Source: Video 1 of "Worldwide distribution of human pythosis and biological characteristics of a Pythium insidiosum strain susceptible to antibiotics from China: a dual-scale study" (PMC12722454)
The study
The authors map reported human cases of pythiosis and characterise P. insidiosum isolate GZ2020, an oomycete (fungus-like, but not a true fungus) from a patient's skin infection in Guangzhou, China. They identify it by culture and sequencing, induce sporulation, examine it by light and electron microscopy, and test drugs in vitro and in mice.

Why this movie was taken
It is part of the basic description of the isolate's life cycle and shows zoospore production under the microscope. In the induction protocol, hyphae grown at 37 °C are put in a salt induction solution mixed 1:1 with Annona squamosa leaf sap; whether this clip used that or the traditional method is not stated. It is a single-panel light microscopy view. No fluorescent marker or stain is described for it, so the green tint should not be read as a reporter. The paper describes hyphae, sporangia, globose vesicles and zoospores as stages of this organism. There is no clock or scale bar; the frame interval is not given, and many frames are repeats (about 425 distinct of 1697).

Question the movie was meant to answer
How does zoospore production proceed in this isolate, and what changes in the field over time?

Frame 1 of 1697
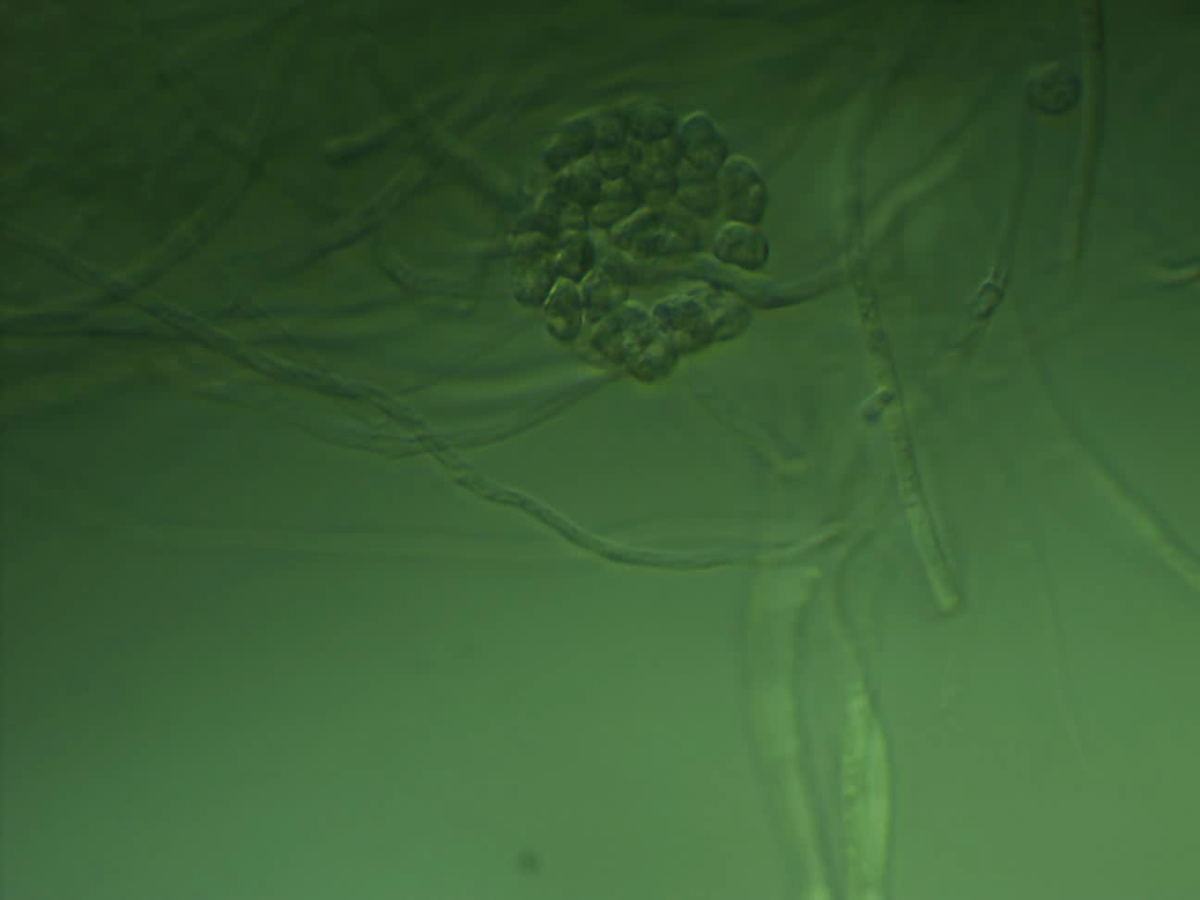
Pythium insidiosum is about to release its swimming stage: a globose vesicle among the hyphae is already packed with several dozen separate, rounded bodies, almost certainly zoospores late in differentiation. The organism grows as broad, sparsely septate hyphae sharing one cytoplasm. In Pythium generally, ion-rich water and low nutrients push some hyphae to act as filamentous sporangia. Their multinucleate cytoplasm flows through a discharge tube into a thin-walled vesicle, where membranes cleave it into uninucleate zoospores. Each builds two flagella, and the vesicle then ruptures. The spores swim, settle on plant or animal tissue, encyst and germinate, which makes them the likely infective stage.

Here the cytoplasm has evidently already been delivered and cleaved, because the bodies have distinct outlines. A hypha running into the cluster is probably the discharge tube. The bodies keep a common round boundary, so the vesicle envelope probably still holds them, though it is too thin to resolve. Neighbouring hyphae range from granular to nearly clear; the clear ones may have emptied, or may simply be out of focus. A lone round cell near another hypha could be an encysted zoospore. Flagella are not resolved, and one frame cannot show motility, so the movie must test whether these spores move, burst free and disperse.

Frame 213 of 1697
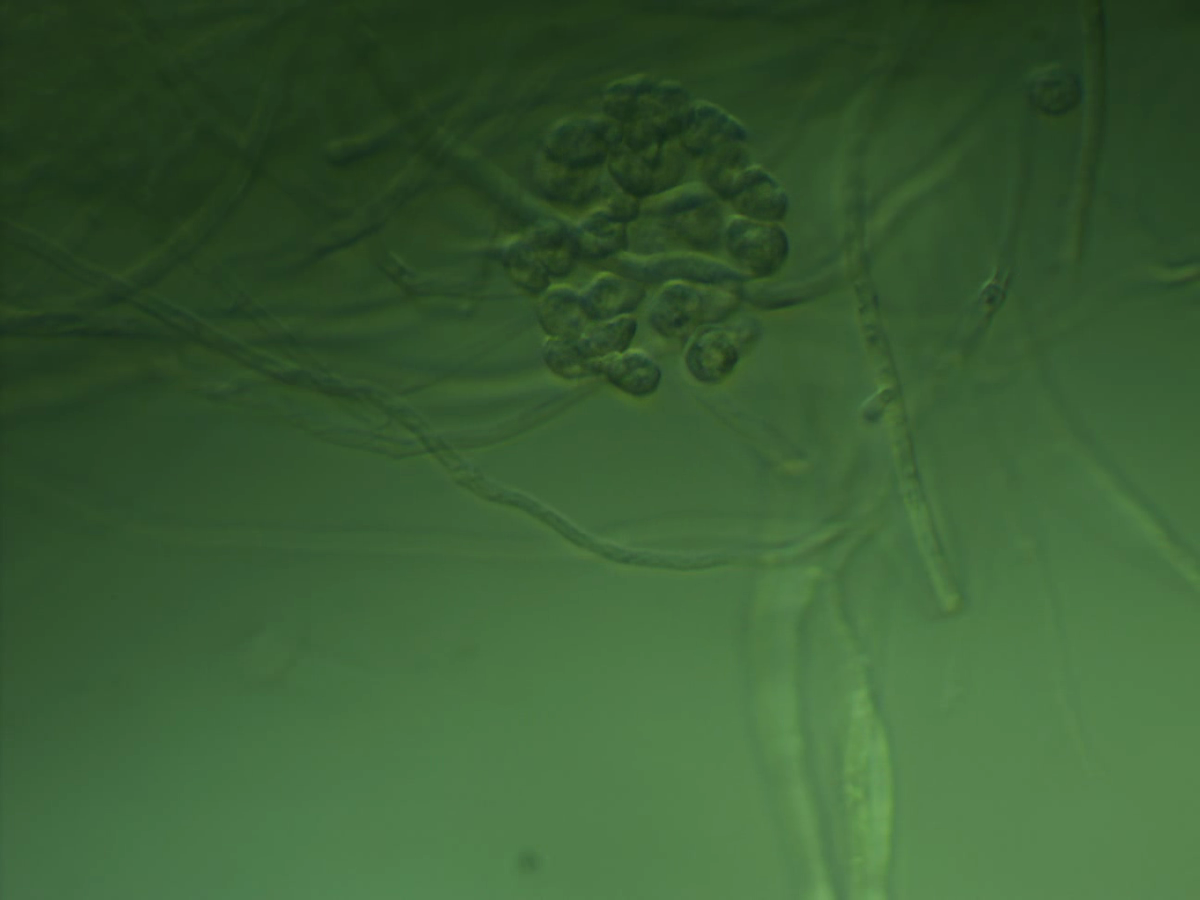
The zoospores are churning and separating inside the vesicle, the final step before release. From the first images onward the packed bodies trade places from moment to moment while the surrounding hyphae stay still, so neither drift nor flow of the medium explains it. Beating of newly assembled flagella is the probable driver, although none are resolved. Several spores now look rounder and more distinct, with clear gaps between groups, as expected if cleavage is complete and the cells are losing contact.

The cluster has spread by about a tenth but its members still stop at a shared limit and none is seen to swim away, which supports an intact, stretchable envelope. Water uptake, pushing spores, or both could be expanding it. Fewer bodies are distinct, but with no escape seen, overlap and focal depth are likelier reasons than loss.

Free cells, probably zoospores, already dash through the open medium beyond the hyphae early in this interval, each gone within a few images. None can be traced to this brood, so a neighbouring sporangium has probably discharged before.

The presumed discharge tube now appears to cross the whole cluster, so it may simply be a hypha passing by. The lone round cell stays put, consistent with a cyst.

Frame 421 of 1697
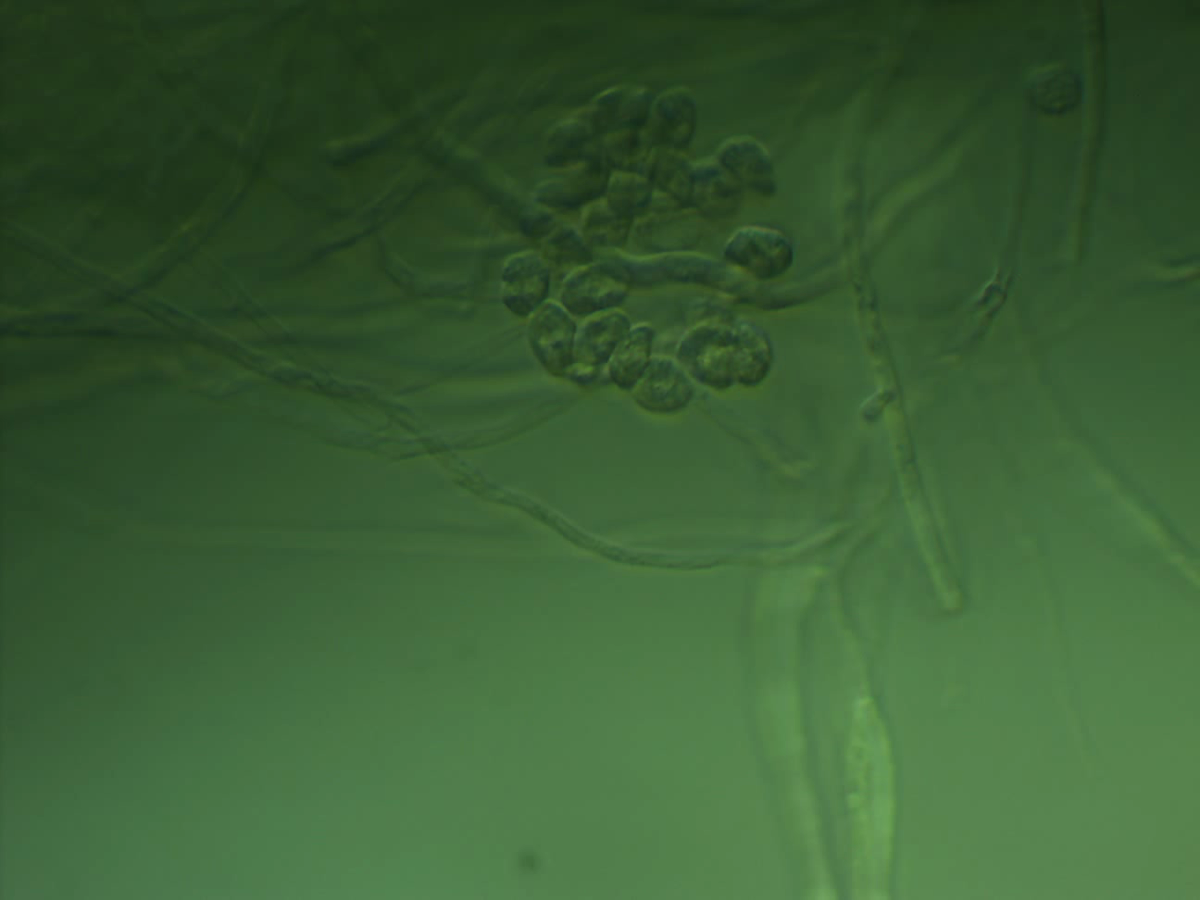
The zoospores keep jostling inside the vesicle, so this is still the pre-release phase. Neighbours regroup repeatedly while the hyphae hold still, which again points to movement generated by the cells, most likely flagellar beating. Their outlines vary between round, oval and slightly bean-shaped. That fits wall-less cells that deform or turn to show different faces; electron microscopy of P. insidiosum zoospores shows a kidney-like body with both flagella arising from a lateral groove (PMC11390559).

Clearer spaces now separate the upper and lower groups, and several spores lie along the rim, yet the cluster's overall span has hardly changed. The envelope therefore probably still confines them, and the earlier suggestion of continuing expansion gains no support here. Fewer cells are distinct, but the area they cover does not shrink and no departure can be followed, so overlap and focus explain this better than loss.

More free cells, probably zoospores, cross the medium beyond the hyphae. One sharp, rounded swimmer covers several body lengths between successive images and none comes from this vesicle, so release elsewhere is probably continuing. The central hypha stays fixed as spores rearrange around it, leaving its role as a discharge tube unresolved.

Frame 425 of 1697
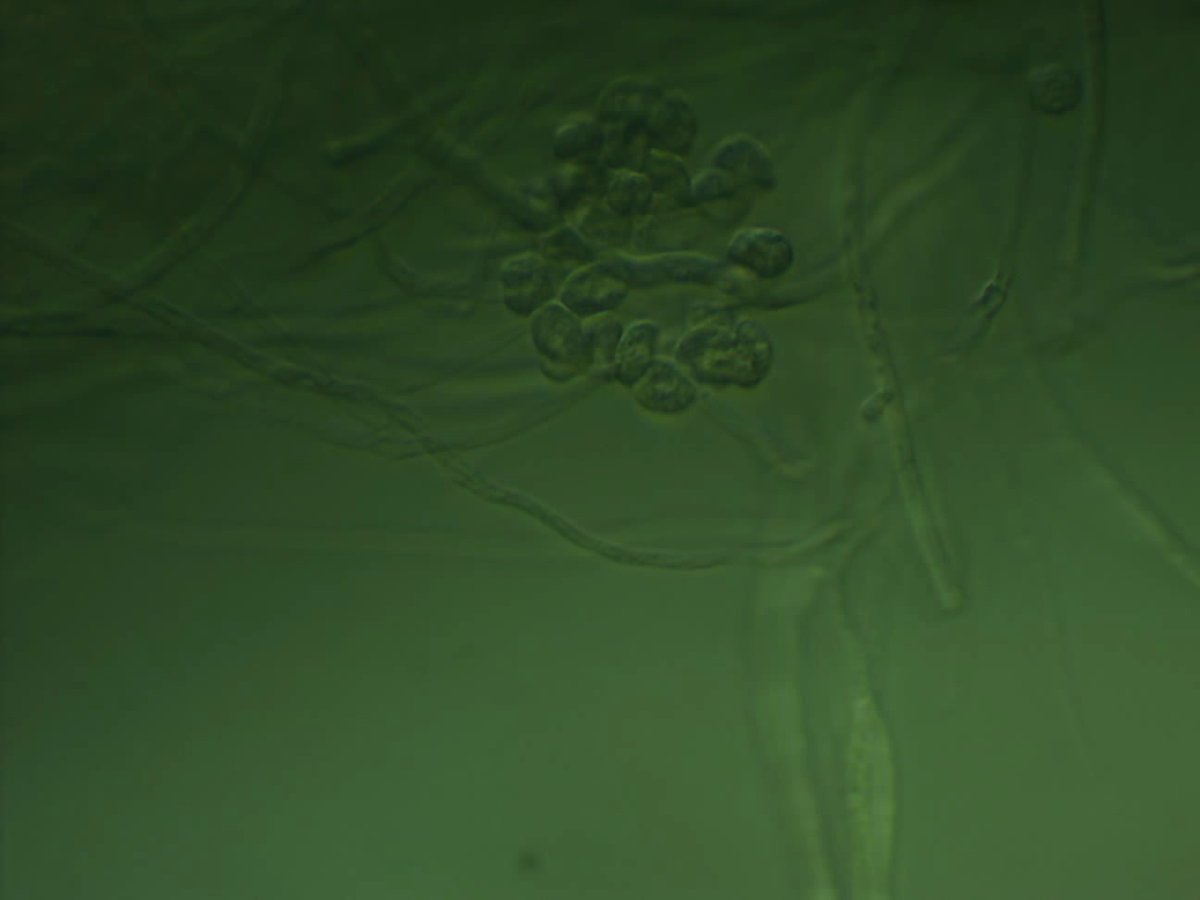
The zoospores are still shifting within the vesicle, and none has left over this very short interval. The movement is uneven. Along the lower rim, one spore now covers more of its neighbour, and at the upper edge another has become rounder and more distinct, while the pair at the lower right and the single spore beside the central hypha barely move. A current or a stage shift would have carried them all together, so individual cells are probably turning or pushing past each other, most likely by flagellar beating, though small focus changes could add to the altered outlines.

The cluster keeps its overall span, so the envelope probably still holds. The hyphae, including the granular swollen one below, and the lone round cell show no change in form or contents. The whole field darkens together, empty medium included, so this reflects illumination or exposure rather than a change in the cells.

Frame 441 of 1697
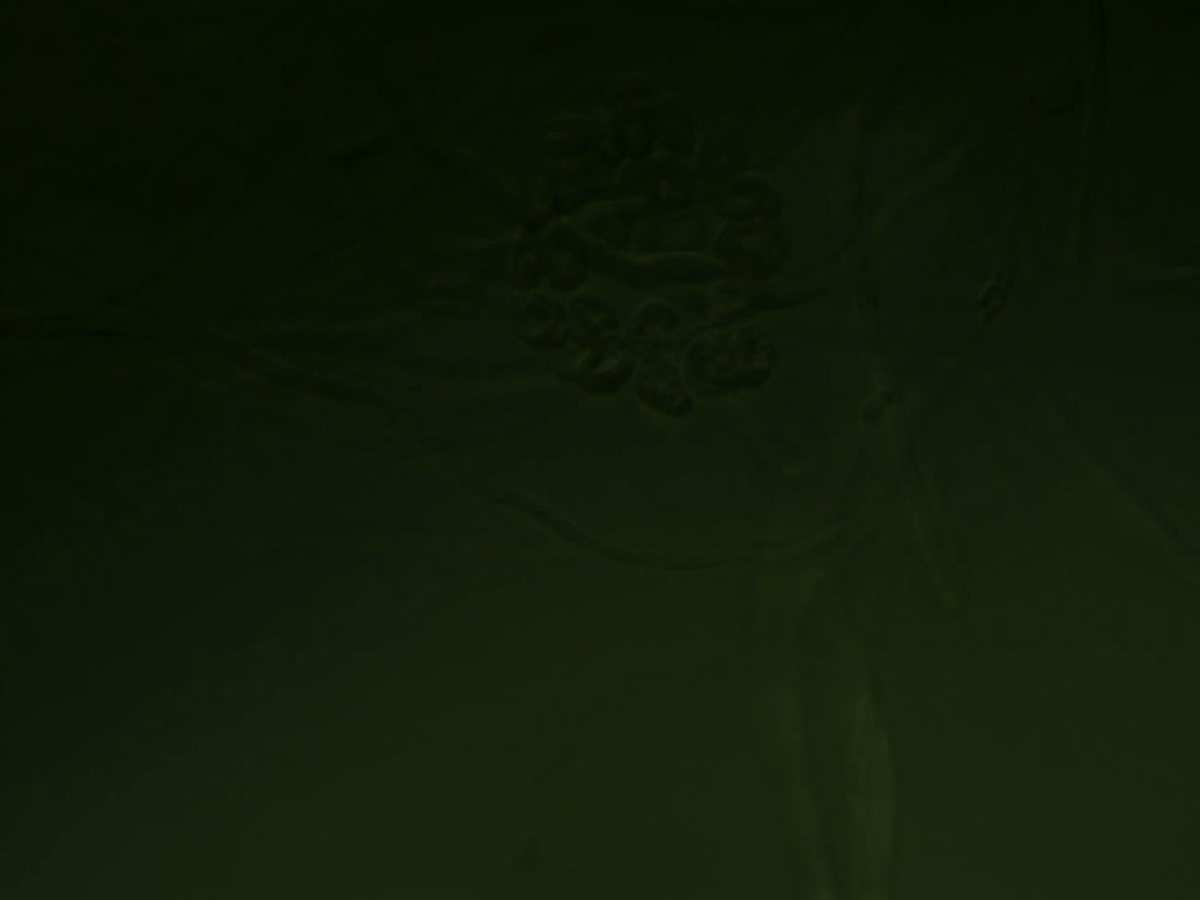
The zoospores keep circulating inside the vesicle, and none can be seen leaving. On the side where one spore sat alone beside the central hypha, the gap above it has closed as other spores moved in, and they now overlap along that rim. The spores on the opposite and lower rims have also regrouped, while the pair at the lower right stays nearly in place. Such uneven mixing among fixed hyphae again favours cell-driven movement, probably flagellar beating.

Several spores now line the periphery around a more open centre, exposing more of the central hypha. Swimming cells held by a closed envelope would tend to collect against it, so this fits confinement, though focus could contribute. The cluster's span is essentially unchanged, giving no sign of rupture.

The light drops abruptly across the whole field, medium included, so the fainter hyphae and lone round cell do not indicate emptying or death, and spore counts are unreliable here.

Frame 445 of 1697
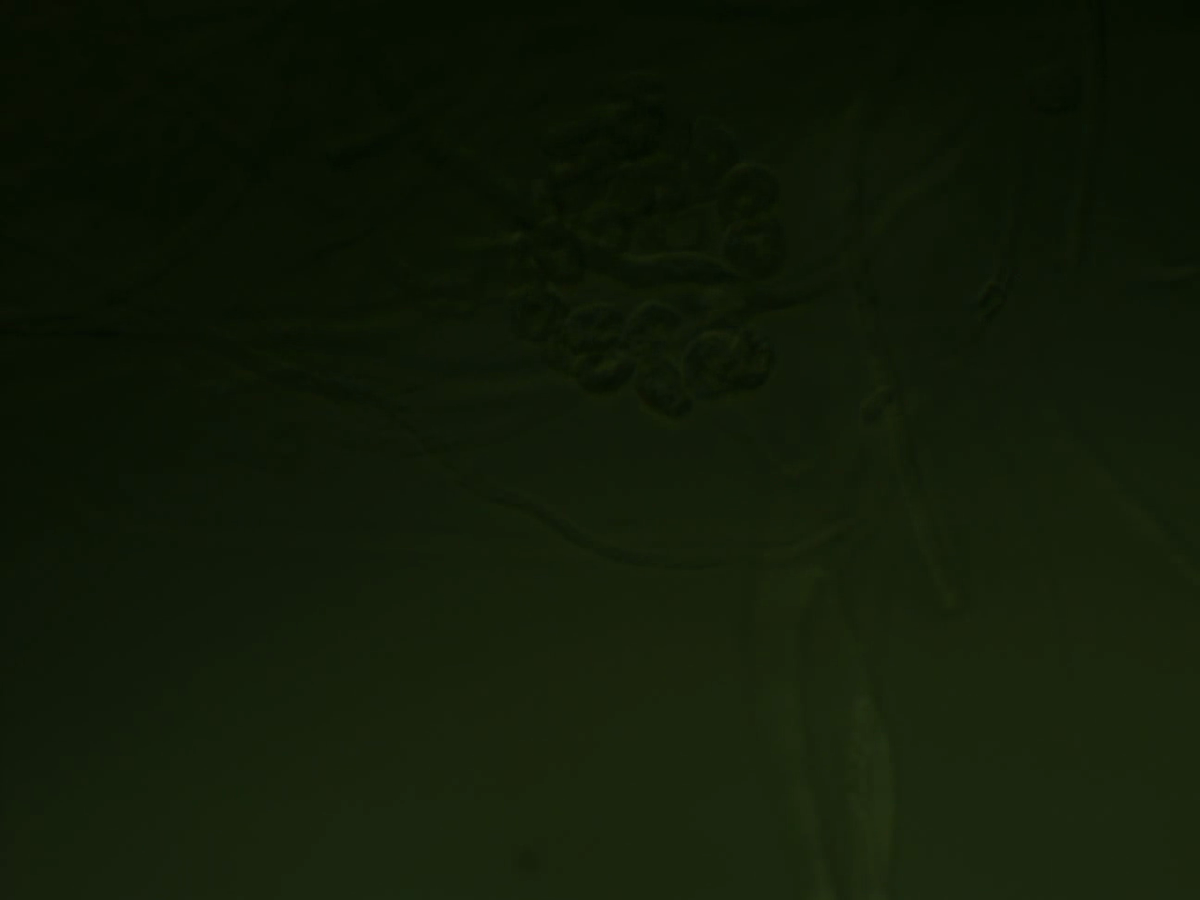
The zoospores keep turning and sliding past one another inside the vesicle, and none is released over these few frames. The two on the rim beside the central hypha, which overlapped before, now show as separate rounded cells. On the opposite side, a pair next to the hypha overlaps more, and a spore in the lower row has moved closer to its neighbour below. The lowest spore and the lower-right pair hardly move. Cells shifting in different directions among still hyphae again point to flagellar beating, with some spores probably wedged or briefly less active.

The ring-like arrangement around a more open centre persists at the same span, so the envelope probably remains closed. The field is still dark, but the granular swollen hypha and the lone round cell remain visible, supporting the view that the dimming is not emptying or lysis.

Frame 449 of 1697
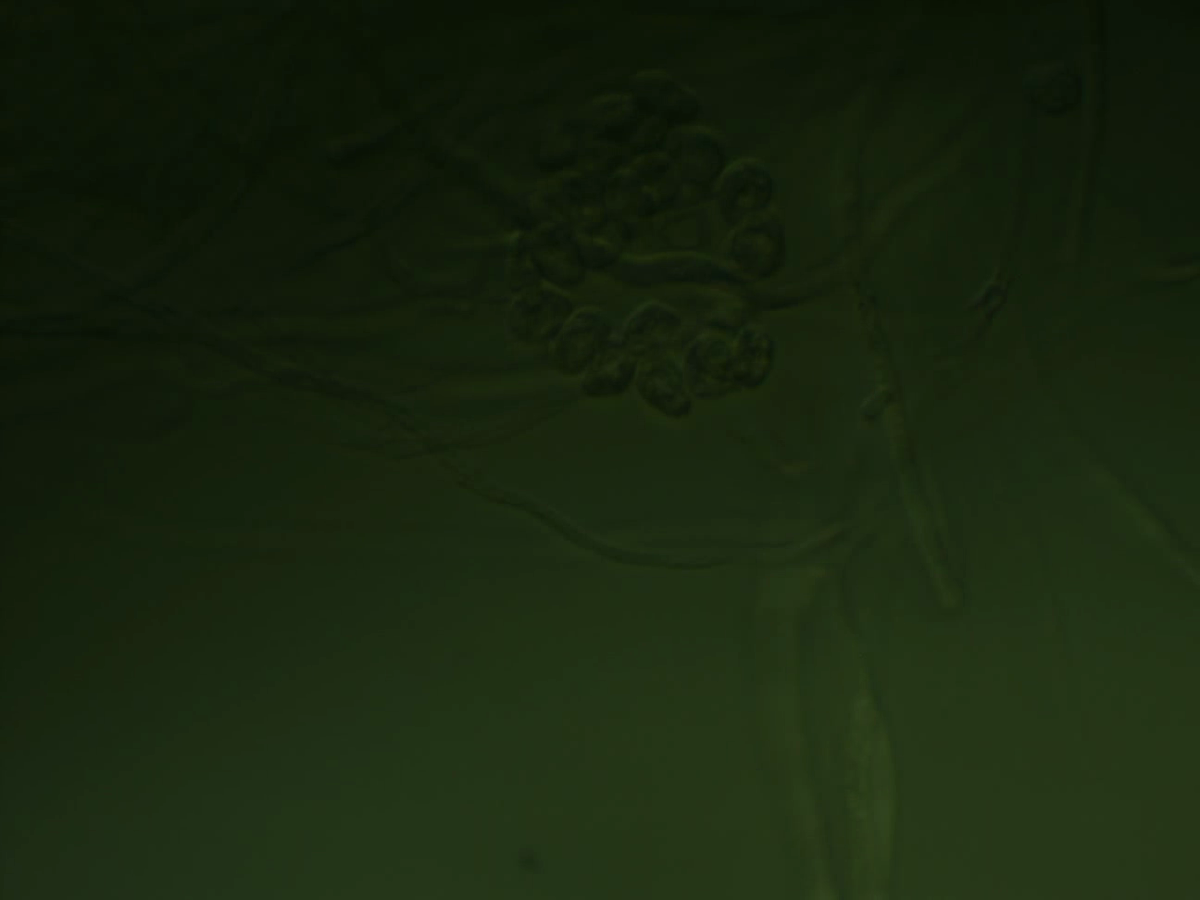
The zoospores are still churning inside the vesicle and none has left. The main change is above the central hypha, where several rounded cells now occupy space that looked nearly open, so the ring-like arrangement was temporary: spores probably swim or get pushed between rim and interior, or between depths, rather than settling at the envelope. In the lower group, two spores that overlapped have slid apart, and the lower-right pair shows a clearer boundary between its members. The two on the rim beside the hypha and the lowest spore keep their places. This mixture of moving and stationary neighbours fits intermittent flagellar beating in a crowded space, though refocusing could also reveal interior cells.

The cluster's span is unchanged, so confinement probably persists. The light partly recovers everywhere, and the hyphae and lone round cell reappear with the same form, confirming that the earlier fading was not emptying or lysis.

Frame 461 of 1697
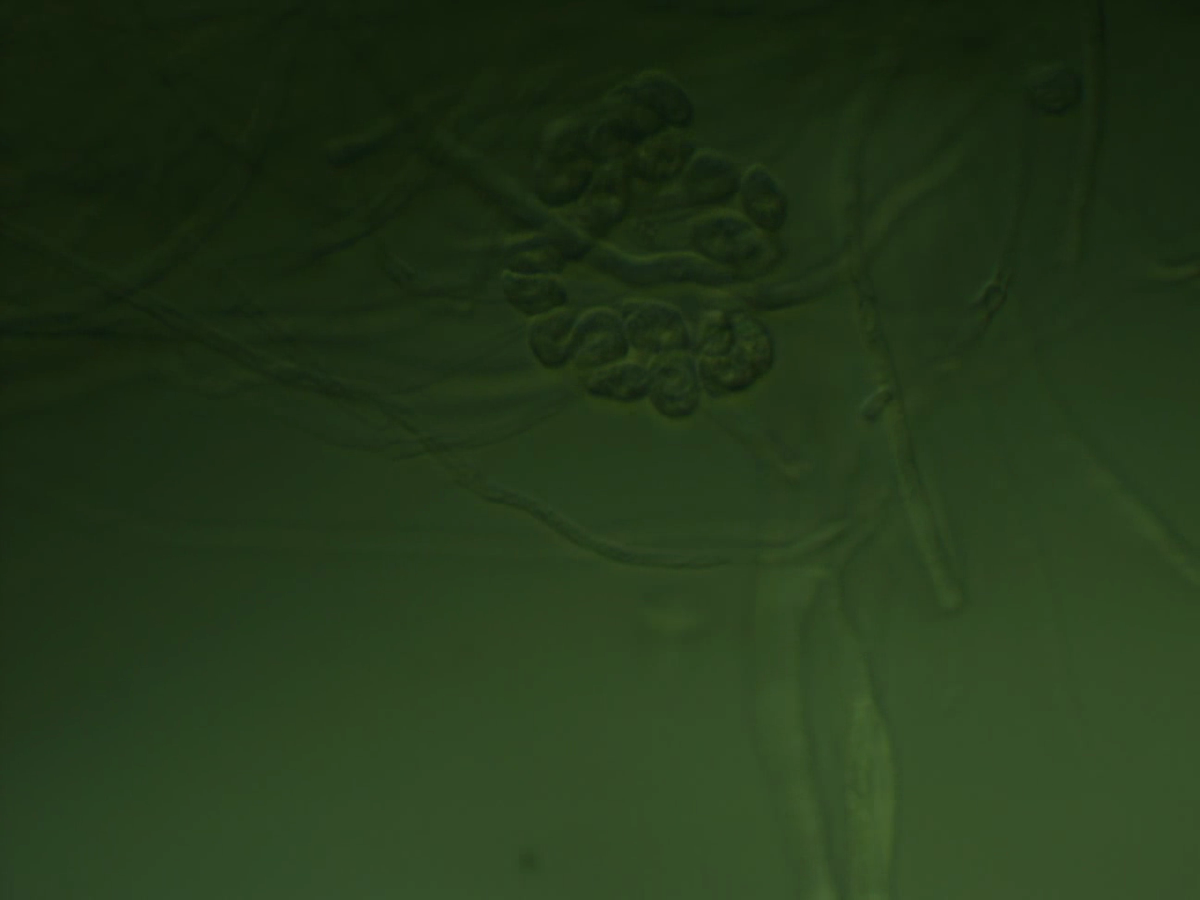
The zoospores keep rearranging inside the vesicle while another free-swimming cell, probably a zoospore, crosses the open medium below the hyphae. The faint, defocused oval, about as large as the confined spores, seems to cover a long distance toward the vesicle within an image or two, while the hyphae stay still. Such speed and direction suggest active swimming rather than drift, though flagella are not resolved and two cells could have been taken for one. It was not seen leaving this cluster and comes in from away from it, and it follows several earlier swimmers, so another sporangium has probably already discharged; an unnoticed escape here is less likely.

Within the brood, one rim spore beside the central hypha now lies elongated along it and its partner has turned oval, while the space above the hypha has reopened. That fits soft, wall-less cells turning and deforming as they push. The lower group has packed together, with its lowest spore nearly in place. The cluster's span is unchanged, so the envelope probably remains closed, and the lone round cell has not moved.

